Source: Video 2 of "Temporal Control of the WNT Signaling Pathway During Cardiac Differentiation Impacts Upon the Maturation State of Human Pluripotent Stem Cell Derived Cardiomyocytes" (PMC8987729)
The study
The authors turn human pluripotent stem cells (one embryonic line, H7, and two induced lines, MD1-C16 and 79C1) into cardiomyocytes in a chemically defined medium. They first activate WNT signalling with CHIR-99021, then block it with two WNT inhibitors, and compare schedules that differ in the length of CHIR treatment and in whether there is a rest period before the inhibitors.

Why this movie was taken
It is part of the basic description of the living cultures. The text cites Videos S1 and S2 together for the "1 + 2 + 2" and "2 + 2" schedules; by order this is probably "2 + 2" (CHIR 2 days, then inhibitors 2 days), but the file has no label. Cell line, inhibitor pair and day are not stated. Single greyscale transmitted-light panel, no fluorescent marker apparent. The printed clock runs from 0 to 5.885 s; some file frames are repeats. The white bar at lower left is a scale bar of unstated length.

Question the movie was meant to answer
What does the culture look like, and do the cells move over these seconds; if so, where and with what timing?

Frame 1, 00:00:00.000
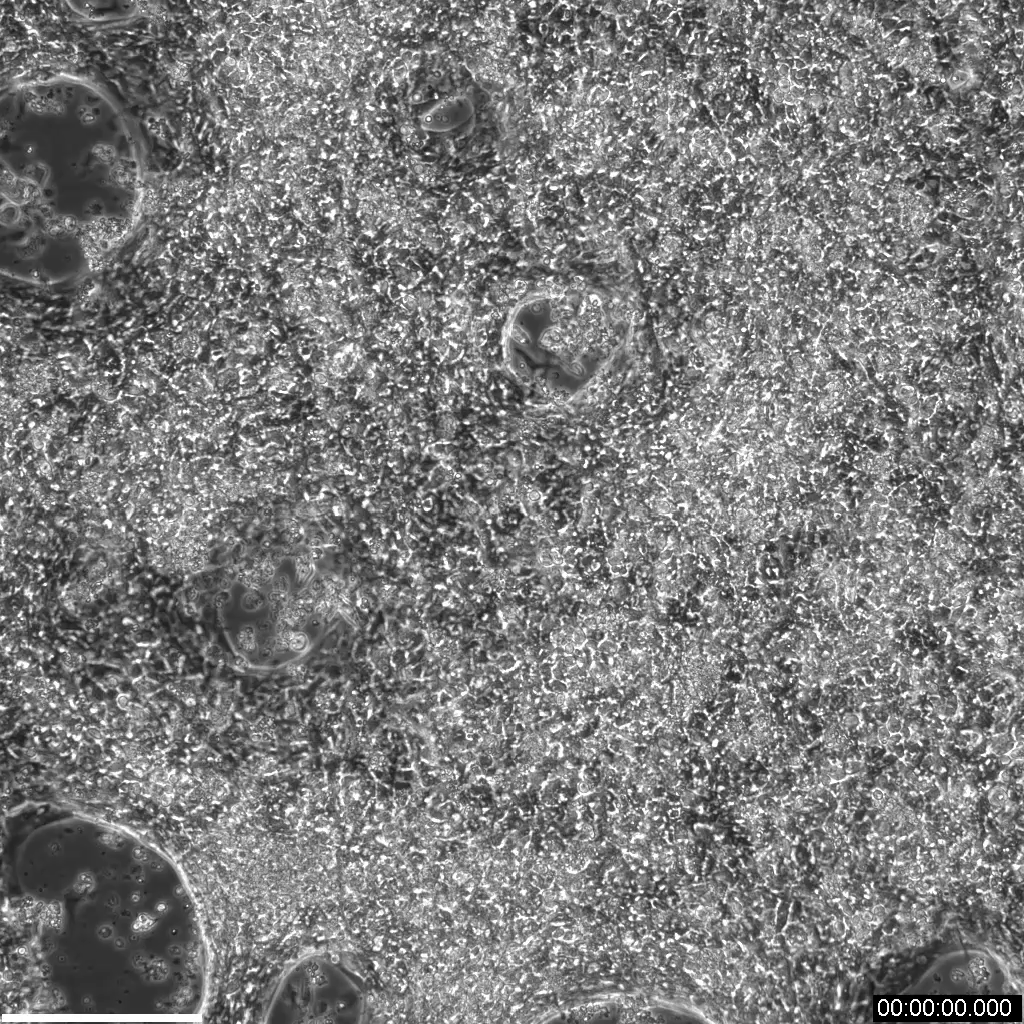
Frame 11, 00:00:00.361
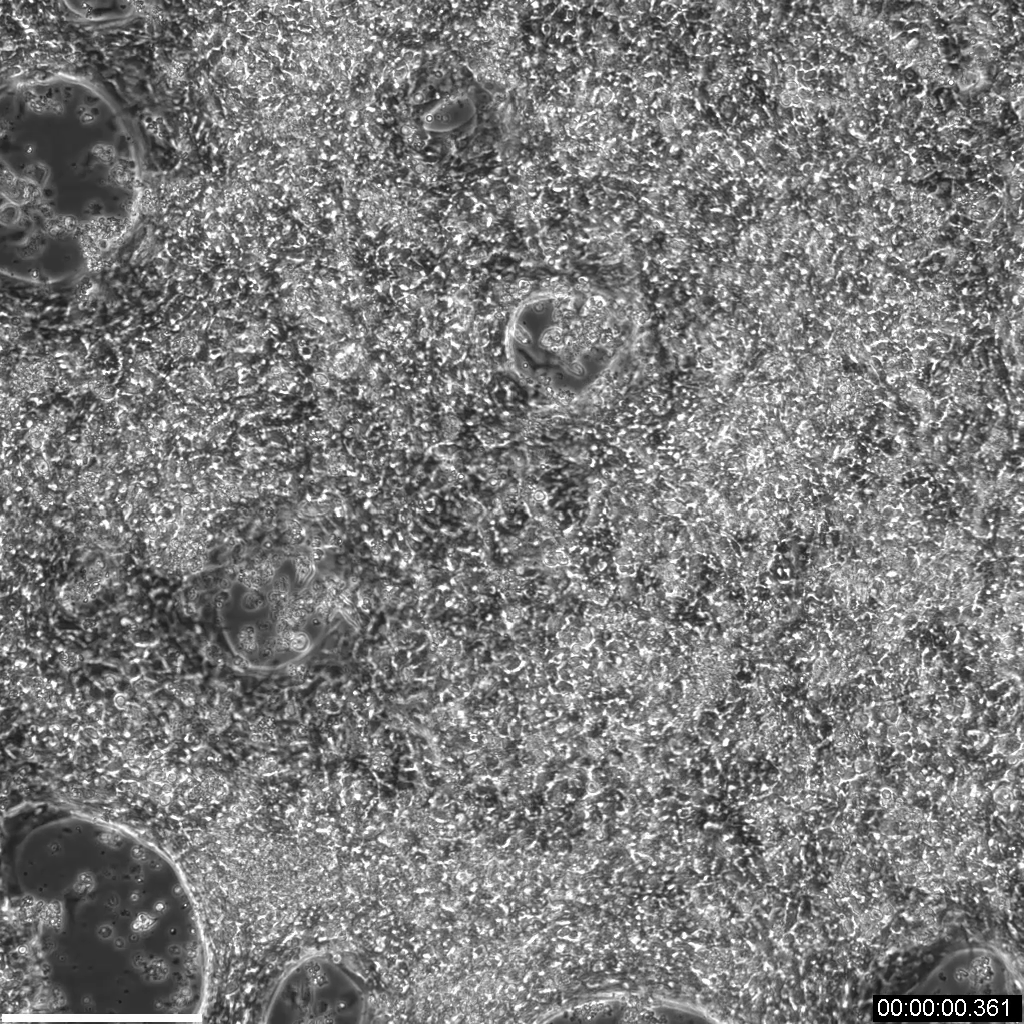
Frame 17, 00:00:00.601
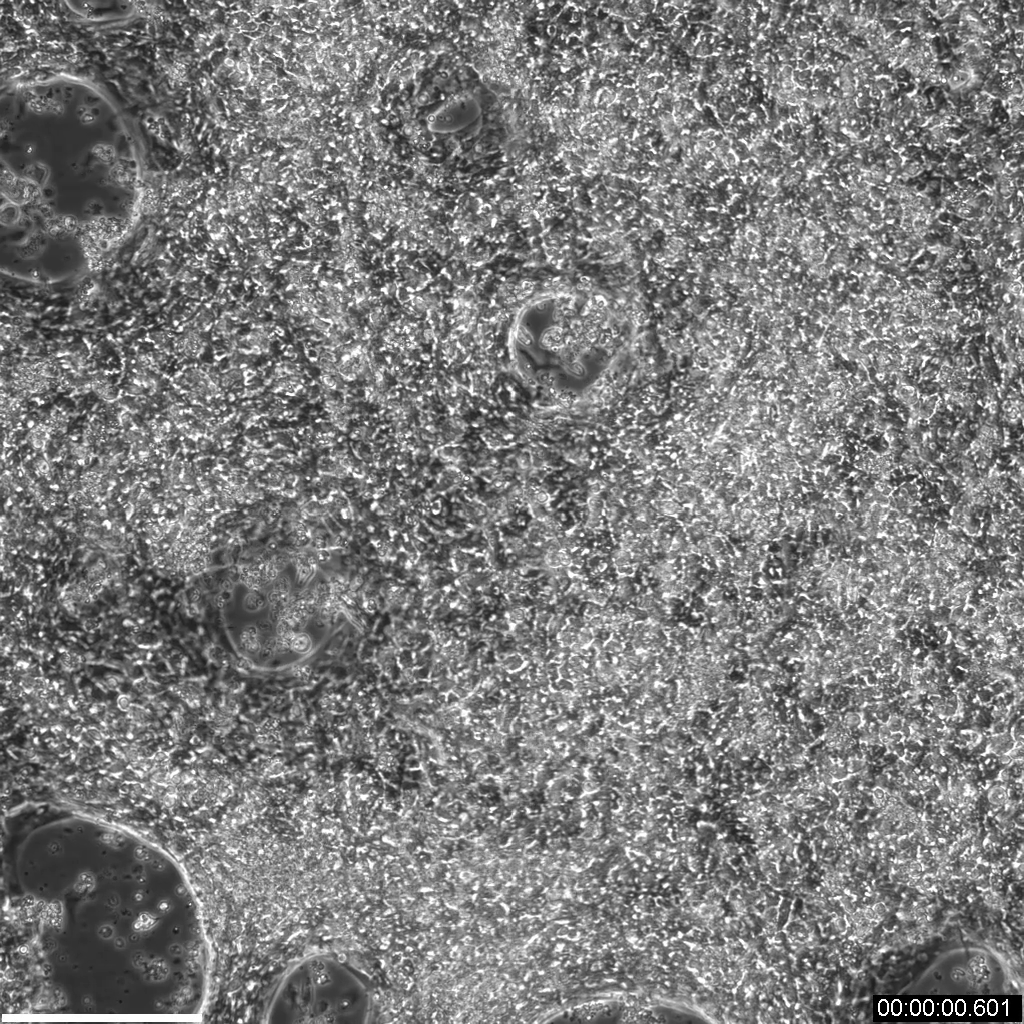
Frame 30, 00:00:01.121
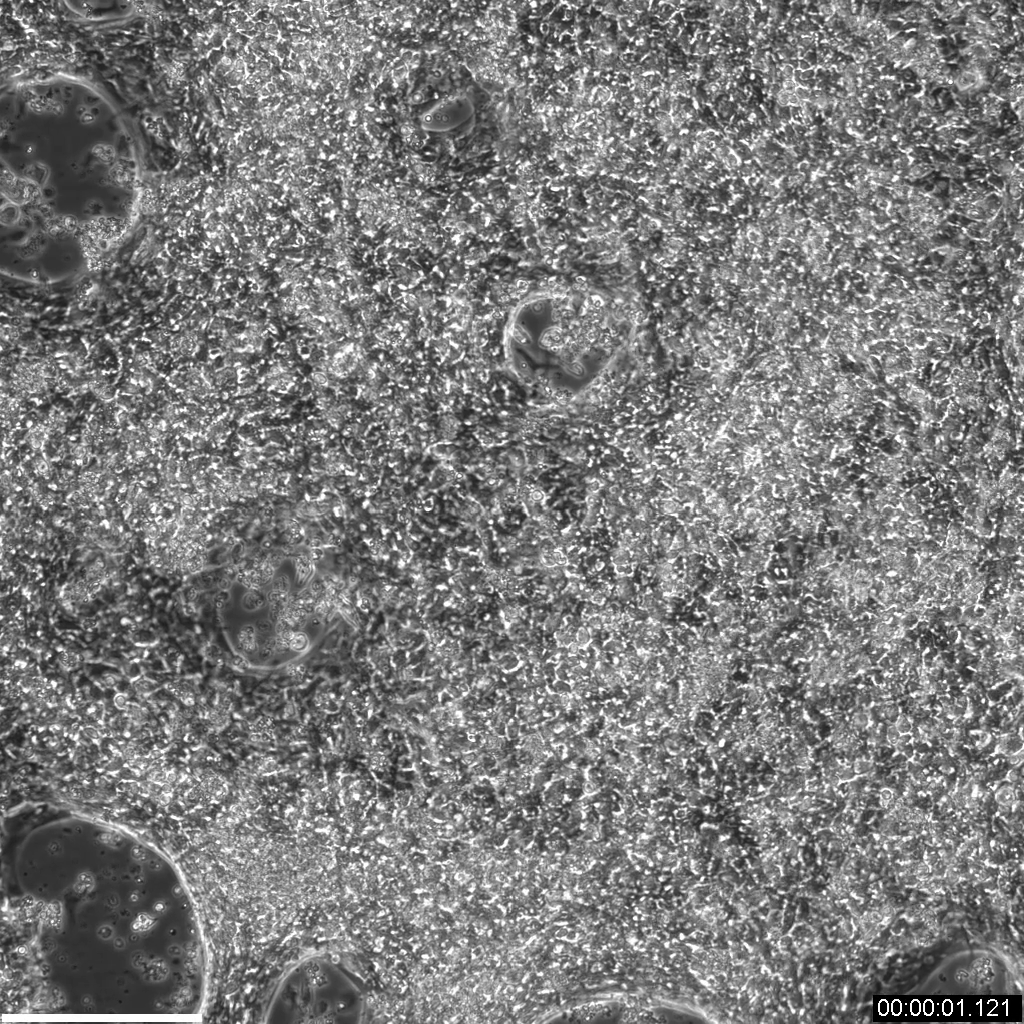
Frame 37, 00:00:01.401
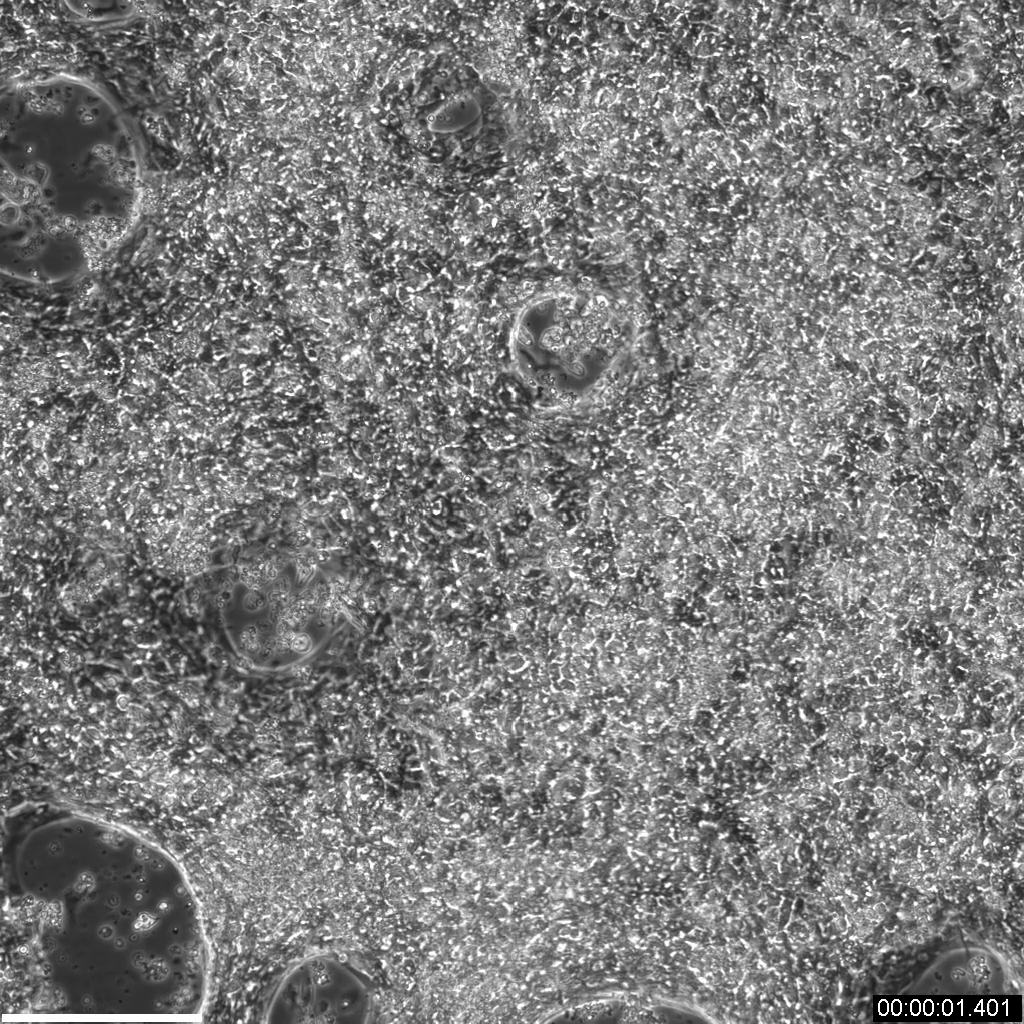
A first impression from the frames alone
Contraction crosses the sheet as a slow wave, with each region stretched before it shortens. Frames and earlier measurements: peak displacement reaches the centre about 0.2 s and the large-gap side about 0.36 s after the far side, in the same order in all seven beats. Tissue ahead of the front is stretched by 2 to 3%, and the far half then shortens below resting length. Established: cardiac sheets coupled by gap junctions usually conduct fast enough for a single microscope field to look nearly synchronous. Inference: conduction is unusually slow (weak gap-junction coupling, immature sodium current, non-muscle cells in the path), or part of the lag is mechanical, with stretch helping to trigger the next cells. The background mentions neither a lag nor a wave.

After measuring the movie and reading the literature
Slow contraction waves, one circling a tissue hole
In two movies of young lab-grown human heart-cell sheets, each beat shows up as a very slow wave of shortening that follows a stretch, and in one of the two the wave circles again and again around a hole in the sheet.

What cannot be settled: there is no voltage, calcium or contraction-block recording, so everything below is motion, and mechanism is inferred.

Each beat of this sheet crosses the field as a slow wave of shortening, and the first reader's timing is right. Tracking 900 tiles over 372 frames (14.8 s) gave 18 beats at 0.83 s. Fastest local shortening moves from the right side to the centre in 0.18 s and to the left side in 0.35-0.36 s, in the same order in 18 of 18 beats. Speed is about 2,060-2,190 px/s. If the bar is the 250 um of Supplementary Figure 1, this is about 2.6-2.7 mm/s; cells about 12 px wide support that scale.

Tissue lengthens by about 2.4% along the wave before it shortens. The ramp lasts more than 0.3 s and is already under way in all columns at the quietest phase, so it is best read as passive pulling. The sheet never rests, so part of it is recovery. One measurement speaks against a fully active wave: the right half shortens to -2 to -4%, but the left third only stretches and returns to about zero. It could be recoiling, although it does so fast and in order. Active conduction is therefore best supported between x=904 and x=520.

The companion movie is stronger. Video 1 beats every 0.98 s, with pre-stretch, and its wave rotates clockwise about a central gap: left, top, upper right, right, bottom. Folded over 15 beats, and again in 2 of 2 separate four-beat blocks, the phase winds by one cycle. The centre sits at the gap's upper-right margin. Close in there is a 0.42-cycle jump, so the core is the gap plus slow or blocked tissue; at 260 px no step exceeds 0.12. One focus would not give this. I read it as re-entry, in 1 of 2 movies; phase-lagged pacemakers remain a rival.

The paper uses both movies only to show "net-like" beating. Its calcium data come from single segmented cells. No passage on a wave or re-entry was found.

Conduction of 35 mm/s at day 18, stretch between neighbours on rigid plastic and spontaneous re-entry in monolayers are known. What is left is an instance: a roughly tenfold slower wave in two movies, and rotation in one that was offered as plain morphology. Calcium imaging with blebbistatin over a wider field would decide.

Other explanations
1) Left third of Video 2 is passive stretch and recoil: FOR, no net shortening below quiet phase. AGAINST, fast shortening in wave order. About 25% for that third; about 3% for the whole field, since the right and centre shorten in sequence.
2) Stretch helps trigger the next cells: FOR, stretch always comes first. AGAINST, lengthening is already under way in all five columns at the quiet phase, while shortening is sequential. About 10%.
3) Phase-lagged pacemakers instead of conduction: same kinematics; neither movie shows a change of order that separates them. About 10%.
4) Ordinary conduction in a wide field: even a 500 um bar gives about 5 mm/s and cells of about 30 um. About 2%.
5) Camera or encoding artefact: FOR, frame 1 is doubled. AGAINST, direction differs between movies and rotates in Video 1; clock steps 40 ms. About 1%.
Source of the Video 2 wave: outside the right edge; the fit puts it near x=1890 px, weakly constrained. Focus or off-screen re-entry cannot be told apart.

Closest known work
All opened as passages, not in full.
PMC9299844, nearest for the stretch: hiPSC-CM monolayers on rigid plastic shorten and stretch side by side, with delays. Differs: multiphasic signals explained by unequal calcium, no ordered slow front.
PMC4452796, nearest for Video 1: spontaneous calcium re-entry in neonatal rat monolayers on glass, core about 0.31 mm2, period 255 ms. Differs: species, calcium readout, faster, no gap named as anchor in the passages read.
PMC5339708: hESC-CM conduction about 35 mm/s at day 18, to 120 mm/s at day 28. Here roughly ten times slower than day 18, if the scale holds.
PMC7511828: phase-contrast motion vectors with field potentials; contraction began at many sites when spontaneous.
PMC7210299: re-entry possible in heterogeneous hiPSC-CM layers. PMC7070090: re-entrant waves in engineered hiPSC-CM rings; its references include spirals pinned to obstacles. PMC10487143: review, slow conduction favours re-entry.
Left as new: only this instance, read from unlabelled transmitted light: a millimetres-per-second wave in 2 of 2 movies and rotation about a natural gap in 1 of 2.

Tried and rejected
Held, looped or repeated frames: only the first is doubled. Singularity inside the Video 2 field: none; interior loops wind 0; one at the left edge by the lower-left gap is unreliable. Video 1 rotation repeated with a smaller window, another reference frame and 2 of 2 four-beat blocks: one singularity each, winding 1.0 at 130, 200 and 260 px. Against a clean result there: the singularity lies at the gap's upper-right margin, not its centre, and moves by a tile or two with method; the first-harmonic map adds an opposite singularity near the right edge; a 0.42-cycle jump sits at 130 px; steps of 0.29-0.32 on the tightest loop and 0.43 on the outermost harmonic loop make those two loops weak. Not done: a synthetic passive-recoil test; the call limit was reached.

